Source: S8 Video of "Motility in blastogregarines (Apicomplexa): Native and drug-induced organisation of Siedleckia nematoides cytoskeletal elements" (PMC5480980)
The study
The authors examine movement and the cytoskeleton in Siedleckia nematoides, a single-celled parasite of the intestine of the marine polychaete Scoloplos cf. armiger. Living parasites are treated with drugs acting on actin or microtubules and compared with controls in seawater or DMSO.

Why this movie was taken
It belongs to the actin-drug experiments. Small pieces of host intestine with attached parasites were placed on a cavity slide in filtered seawater with 30 μM cytochalasin D, which disrupts actin filaments and inhibits actin polymerisation. The movie was taken at 25 minutes of incubation and includes parasites attached to the host tissue and detached ones. It is unlabelled, greyscale transmitted-light microscopy, with no fluorescent marker. The first and last frames show different fields, the first with black side borders, so the file probably joins several clips. Many frames are repeats. No clock or scale bar is visible in those frames; frame interval and scale are not stated.

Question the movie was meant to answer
How do attached and detached parasites move, if at all, at this time in the drug, and which parts of the cell take part?

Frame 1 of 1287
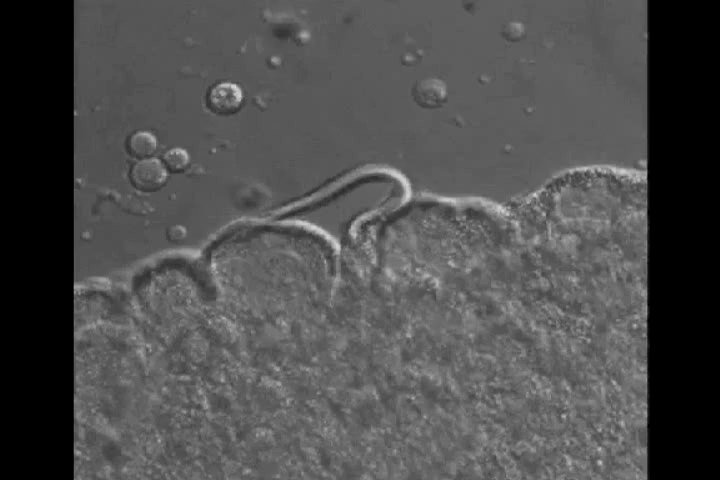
Siedleckia nematoides is a worm-shaped single cell that lives attached by its front end to the gut epithelium of a polychaete, leaving the rest of its body free to bend in the lumen. Work on this species describes lively bending, twisting and pendulum-like swinging rather than the gliding of many apicomplexan relatives. In those relatives, myosin pulling on short actin filaments beneath the plasma membrane drives gliding, while microtubules under the pellicle mainly give shape. Here, either system could contribute to bending, so cytochalasin D tests how much movement survives when actin filaments are disrupted.

At 25 minutes in the drug, at least one parasite still holds a strongly curved shape: its slender body arches off the lobed host tissue and folds back in a hairpin, with one end dipping into a cleft between lobes. The thin curved profile over the neighbouring lobe follows the lobe's surface and is probably its own margin rather than a second parasite. The cleft may hold the attachment site, but the contact itself is not resolved. The smooth, unbroken outlines suggest that the cell has not collapsed. The rounded cells floating nearby are probably shed from the host tissue.

One frame cannot separate active bending from a fixed or passively held curve; the test is whether these bends change or travel along the body.

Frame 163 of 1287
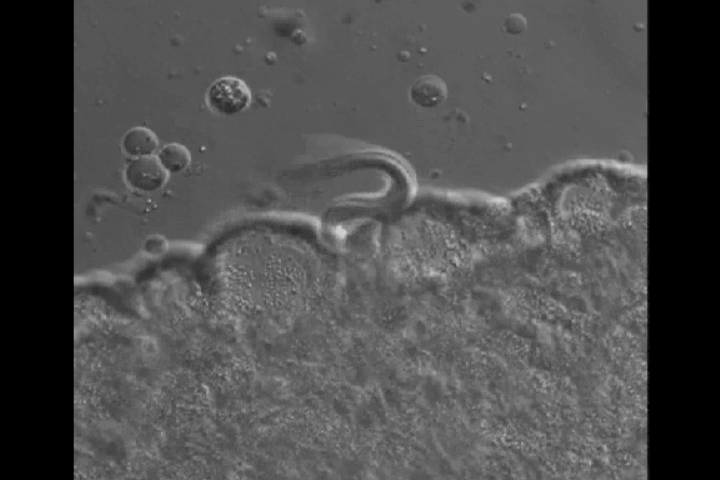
The attached parasite is still bending actively after 25 minutes in cytochalasin D, which settles the question of a fixed curve, and each bend passes along its body from base to tip. A new arch of opposite sense forms near the base while the hairpin is still tight; the hairpin then shifts outward until only the tip is curled, and the tip unrolls in a blur over the opposite host lobe. The mirror image follows, returning the cell nearly to its original form before it starts to change again. The floating host cells stay almost in place, so currents are not pushing it. The base remains in the cleft, acting as an anchor, while the free part sweeps widely.

During both swings the body forms an S, with opposite curves in its basal and distal parts. Bending is therefore set locally along the cell rather than by a rigid body pivoting at its attachment. Microtubules beneath the pellicle could supply elasticity or force, but drug-resistant or remaining actin could also contribute; this movie alone cannot separate them.

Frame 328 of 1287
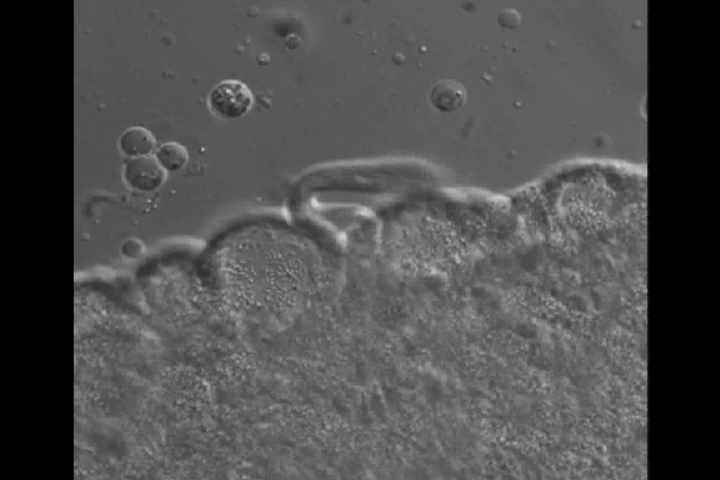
The attached parasite keeps swinging like a pendulum in cytochalasin D, with no clear loss of reach. Its main bend switches from one side of the cleft to the other, back again, and then over once more, and each time the free end folds toward the opposite host lobe. Because the bends reverse repeatedly, elastic recoil from a single bent shape cannot explain them; the cell must be reloading the curvature from alternating sides.

The body bends without obvious bulging or shortening, so probably one flank shortens or slides relative to the other, and then the roles swap. Sliding or flexing of microtubules under the pellicle would fit, but so would residual actomyosin. In each swing the base reverses first: it already leans the new way while the distal part keeps the old curve, and the tip, still curled opposite to the new basal arch, is the last to unroll and the most blurred. This order again points to local control passed outward from the base. The base stays in the cleft, so attachment withstands the pulling.

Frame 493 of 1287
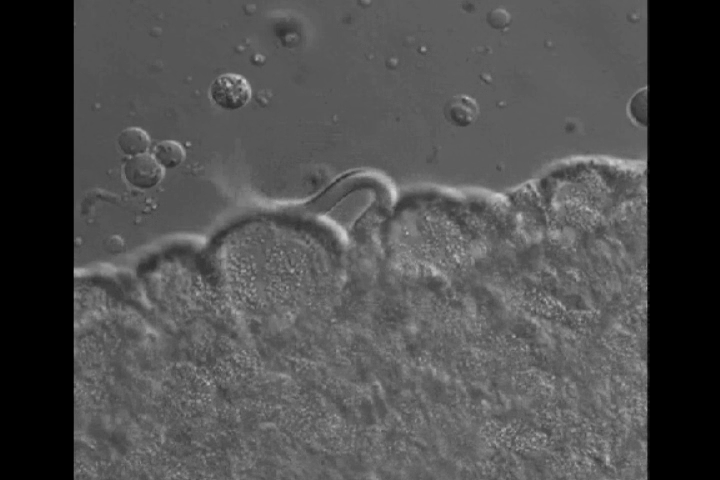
The attached parasite runs a repeatable beat rather than irregular swings. From a posture with the free end over one host lobe, a new opposite bend appears near the base, making an S. That arch then enlarges as the free end is thrown over the other lobe. Next, a hairpin sits farther out along the body, and the free end returns to the first side. The same sequence of shapes begins again, ending with the body arched and its tip blurred. Since the start, the tip has unrolled over the same lobe about once every 125 frames, so the rhythm is steady and shows no sign of fading.

Bends start near the attachment and travel toward the free end. The tip blurs while the basal arch stays sharp, because the tip is whipped along last.

If the drug has reached its target in this cell, such regular reversals argue that the bending does not need continual actin polymerisation. Nothing in the movie reports the state of the filaments, however, and in some gliding gregarines 10-30 μM cytochalasin D took more than an hour to stop movement (PMC3849649). Microtubule-based force remains plausible, and stable or unaffected actin filaments are not excluded.

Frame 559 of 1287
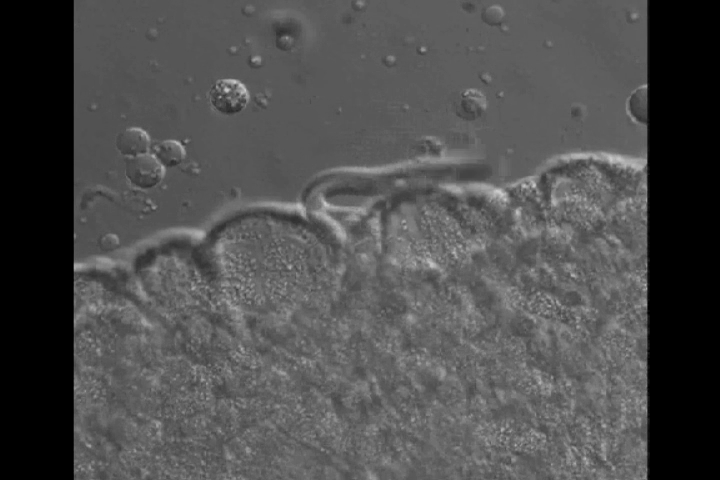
The parasite again passes a bend along its body from attachment to tip, and here the passage can be followed almost continuously. At first, one arch near the cleft throws the long free part over one host lobe. The basal part then leans the opposite way and lengthens, while the part beyond the arch shortens until only a curled tip remains. The hairpin stays over almost the same place as the body feeds through it; the tip then unrolls in a blur, leaving the body stretched over the other lobe with a new bend at its base.

A passive tail flicked from the base would also lag, but drag and elasticity should tend to flatten its curve. This bend stays tight, so force is probably generated along the body, with shortening or sliding switching flanks in sequence. The fast finish fits a shrinking distal part meeting less drag. The anchor holds throughout.

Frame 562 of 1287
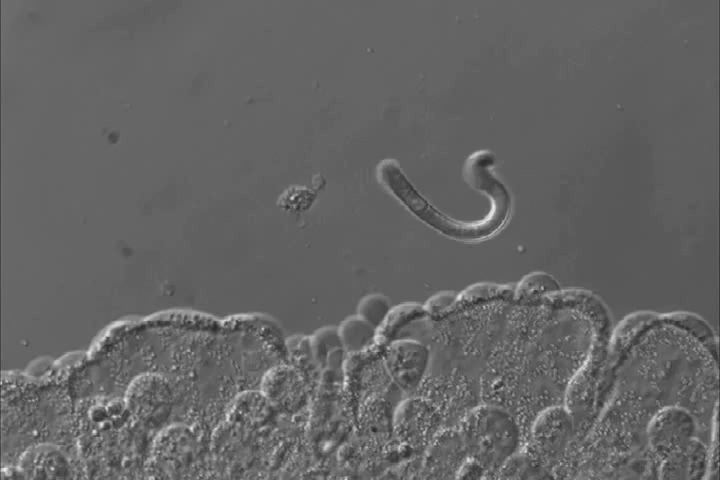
The movie has cut to another clip, so this is not the tethered parasite letting go; it shows a detached Siedleckia nematoides, free in the seawater above a different piece of host gut. One half of its body is nearly straight, while the other bends tightly into a hook whose end turns slightly back the opposite way. Curvature therefore need not come from pulling against an attachment. The blurred, strongly shaded hooked end probably rises out of the focal plane, so the bend may be partly three-dimensional.

Its outline is smooth and its width fairly even, with no sign of collapse in the drug. The clear oval inside the straighter half is probably a nucleus. Which end is the front cannot be told here.

A single pose does not show movement. If bends travel along this free cell too, the bending machinery works without an anchor; whether that moves the cell forward is a separate question.

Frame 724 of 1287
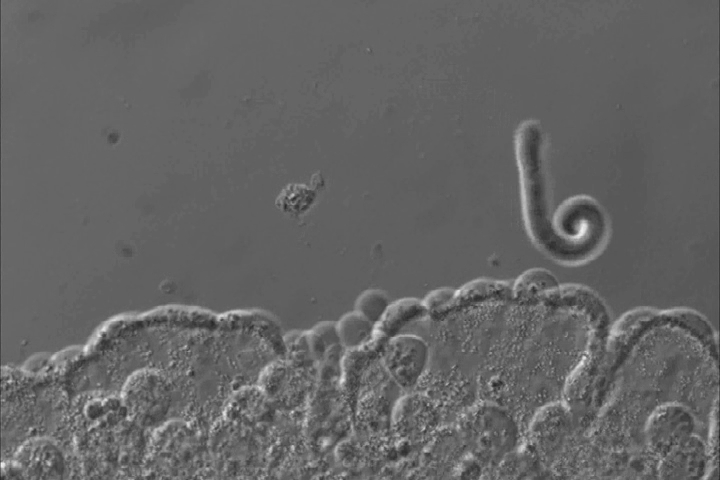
The detached parasite bends vigorously in cytochalasin D, so the bending machinery needs no anchor. Its hooked end turns back the opposite way, and this new curve enlarges into a hairpin nearer mid-body while the older bend flattens. The body then opens, with both ends blurred by fast movement, before the leading end curls in the reverse sense and tightens into a spiral of more than one turn.

If this remains the same end, bends start there and spread along the cell, as they did from the attached parasite's base. By that analogy it is probably the front end. The spiral needs strong, sustained one-sided shortening or sliding, probably along the pellicle's microtubules, although drug-resistant actin is not excluded.

The cell also turns and shifts toward its curling end while neighbouring debris stays put, arguing against bulk flow. Backward-travelling bends could supply thrust, but this single shift does not establish directed swimming.

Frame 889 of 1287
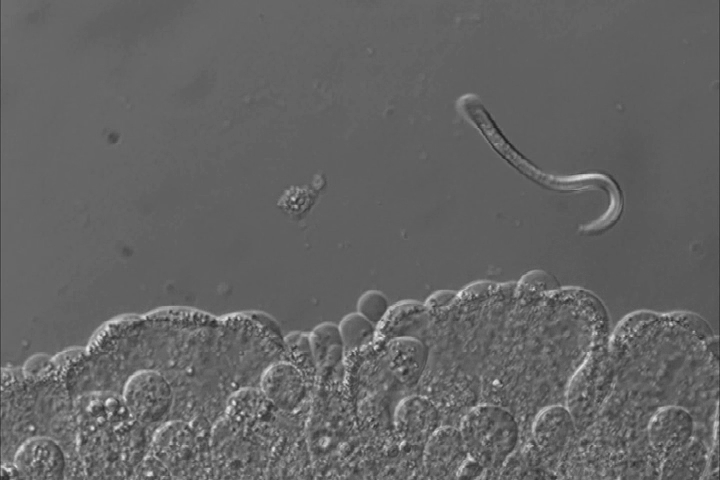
The detached parasite reverses the travel of its bends: in this cycle a bend moves from mid-body toward the slender, tapered end, where the previous cycle's bends began. The spiral at that end shrinks into a small hook and unwinds outward, while an opposite bend has already formed nearer mid-body. That second bend sharpens, becomes a broad hairpin and comes to lie about a quarter of the body length from the tapered tip, followed by another reversal behind it.

The tapered end is still probably the front, because bends earlier began there and attached cells in seawater, in a companion movie of the study, look slender at the base and rounded at the free end. If so, bends need not always run front to rear in a free cell; without an anchor, either end may lead. Shortening or sliding probably switches flanks as each bend passes, and the full unwinding makes the spiral an extreme bend rather than a locked contracture.

The blunt end swings outward, is drawn back during the hairpin, then extends again, while the cell as a whole stays near the same host lobe. Bending without an anchor thus yields little net progress here, weakening the case for directed swimming. Microtubules remain a candidate driver, untested by this drug alone.

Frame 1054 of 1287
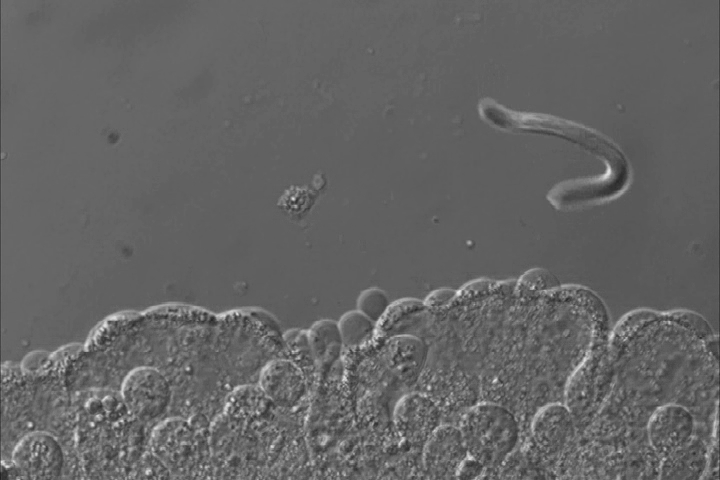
The detached parasite still drives strong bends after 25 minutes in cytochalasin D, and now they travel away from the tapered end again. That end tightens from a hook into a full coil, the coil opens as the blunt end whips round in a blur, and the tip keeps only a short hook. The hook's bend then moves from about a sixth to about a third of the body length from the tapered tip and sharpens into a hairpin, while an opposite bend ahead of it shifts from mid-body toward the blunt end and disappears.

Two bends of opposite sense moving together toward the blunt end look like a travelling wave, opposite in direction to the previous cycle's. The tapered end, with its small bright, blunt-cut tip, is probably the front that normally grips the host, and the blunt end lags and whips like the attached cell's free end. The free cell can apparently send bends either way, but what selects the direction is not visible.

The repeated coiling and full release suggest switchable force along the flanks, not contracture. The cell remains over the same lobe, so net progress is still slight.

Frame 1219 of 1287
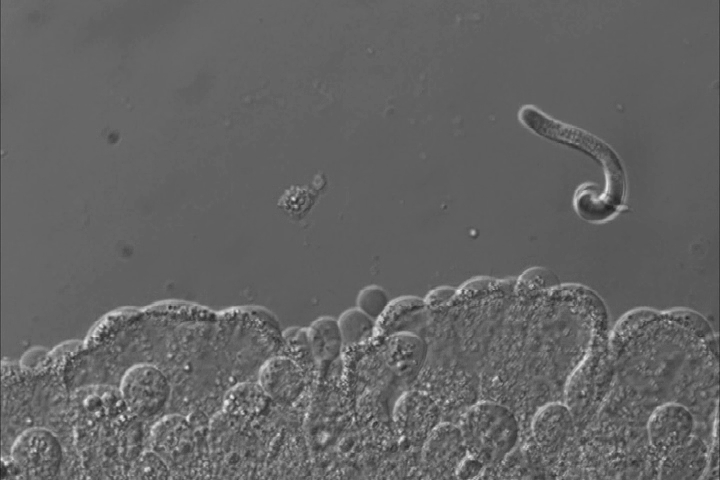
The detached parasite completes another reversal and coils again, so this beat is still being renewed in cytochalasin D. Its hairpin opens as the tapered end whips to the opposite side, making a bend of opposite sense; a new counter-bend then appears at that tip while the older bend lies nearer mid-body. The tip's bend grows into a coil as the rest straightens. This supports bends starting at the tapered end, the probable front, although the older bend fades without being followed to the blunt end.

The slender tip now crosses the body and projects beyond it, so the coil is helical rather than flat. That could arise if the shortening or sliding flank runs obliquely, or if the flattened cell twists as it bends. Fine transverse ripples during the bends may be pellicle wrinkling under compression.

The blunt end swings out in a blur and returns, leaving the cell over the same lobe: vigorous motion, little net travel.

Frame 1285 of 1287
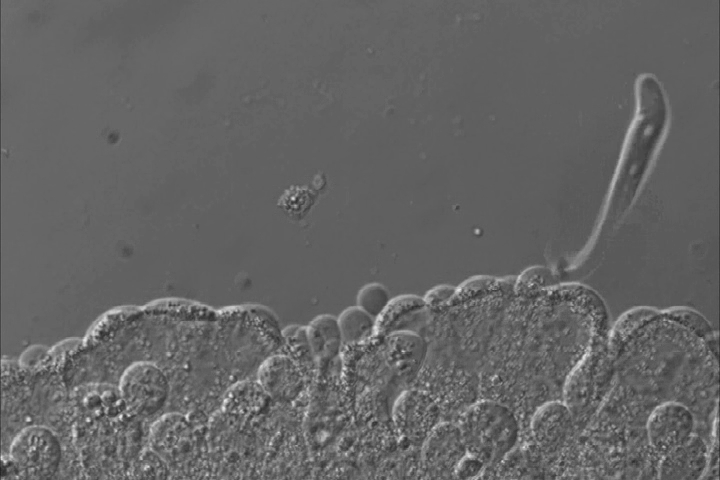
The detached parasite unwinds its coil and straightens, so even its tightest curvature is released while the cell is in cytochalasin D. The tapered tip slips across the body as the coil opens into a loop, then a hairpin. The tip then sweeps out in a blur, leaving the bend nearer mid-body. Finally, only a gentle curve of the same sense remains near the blunt end. If it is the same bend, this supplies the passage toward the blunt end missing last time and supports the tapered end as the front.

The straightened body looks broader and shows clear spots in a row, probably nuclei. A flattened cell turning its broad face into view would explain this, favouring twist as part of the coiling; in a companion movie, detached cells in seawater look ribbon-like, with a similar row of spots in the blunt half.

The tip ends beside the host lobe, but neither contact nor reattachment can be established. Attached and free cells both keep bending here, so ongoing actin polymerisation may be dispensable, unless the drug has not yet acted fully; microtubules remain the likely, unproven driver.

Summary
*Siedleckia nematoides* moves by bending its whole worm-shaped cell, probably by shortening or sliding one flank and then the other. At 25 minutes in cytochalasin D, both parasites filmed still do this; real intervals are unknown, so times are frame numbers. In frames 1–559, the attached parasite stays anchored in a cleft between host lobes while its free part swings from side to side. Each bend forms near the base and passes to the tip, and the full beat repeats about every 125 frames without fading.

The second clip, from frame 562, shows a detached parasite. It hooks, coils, forms hairpins and unwinds repeatedly, straightening almost fully by frame 1285. Its bends are less regular: most start at the tapered end, the likely front, and spread toward the blunt end, but in frames 784–904 one moves from mid-body toward the tapered tip. It shifts by roughly 0.6 body length between frames 562 and 1285, mostly before frame 724, and its path gives no clear evidence of directed swimming.

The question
The movie answers partly. Clearly, both attached and detached parasites move actively. The attached cell bends and swings along its free body while its base holds (frames 1–559). The detached cell bends along its length, coils its tapered end and whips its blunt end (frames 562–1285). It drifts or propels itself modestly, while nearby debris stays put; gliding on a surface is not seen. The study's seawater movies show the same kinds of movement: swinging, twisting attached cells and free cells that curl the tapered end. This movie does not show whether the drug slowed movement, because it has no time scale or early time point. It also cannot show that actin was disrupted, or that microtubules drive bending. In gliding *Gregarina* species, 10–30 μM cytochalasin D took from 10 minutes to 2 hours to stop movement (PMC3849649), so 25 minutes may be too early; the authors' 6-hour movie is titled as showing decreased, limited motility. One cell per condition is followed.

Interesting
1. Bends travel only base to tip in the attached cell, but in either direction in the free one, suggesting that a signal or force switches flanks in sequence and that anchoring may fix which end leads. I am confident of the direction in the attached cell, moderately so for the free one, where coils hide parts of the body. High-speed imaging with curvature plotted along the body, before and after detachment and with and without microtubule drugs, would test direction and force source.

2. The detached cell's coil crosses over itself near frame 1219, and its body looks broader when straight at frame 1285. A flattened cell may twist as it bends, perhaps through obliquely arranged cytoskeleton; seawater cells look ribbon-like too. I am fairly sure the coil is three-dimensional, unsure of its cause. Volumetric imaging and tubulin staining at captured bends would help.

3. The base stays anchored during vigorous swings in the drug, so holding on may not need continual actin assembly. I am confident it held, but stable actin, incomplete drug action or mechanical wedging could explain it. Detachment under measured flow, in drug and DMSO, with actin staining and electron microscopy of the contact, would test this.

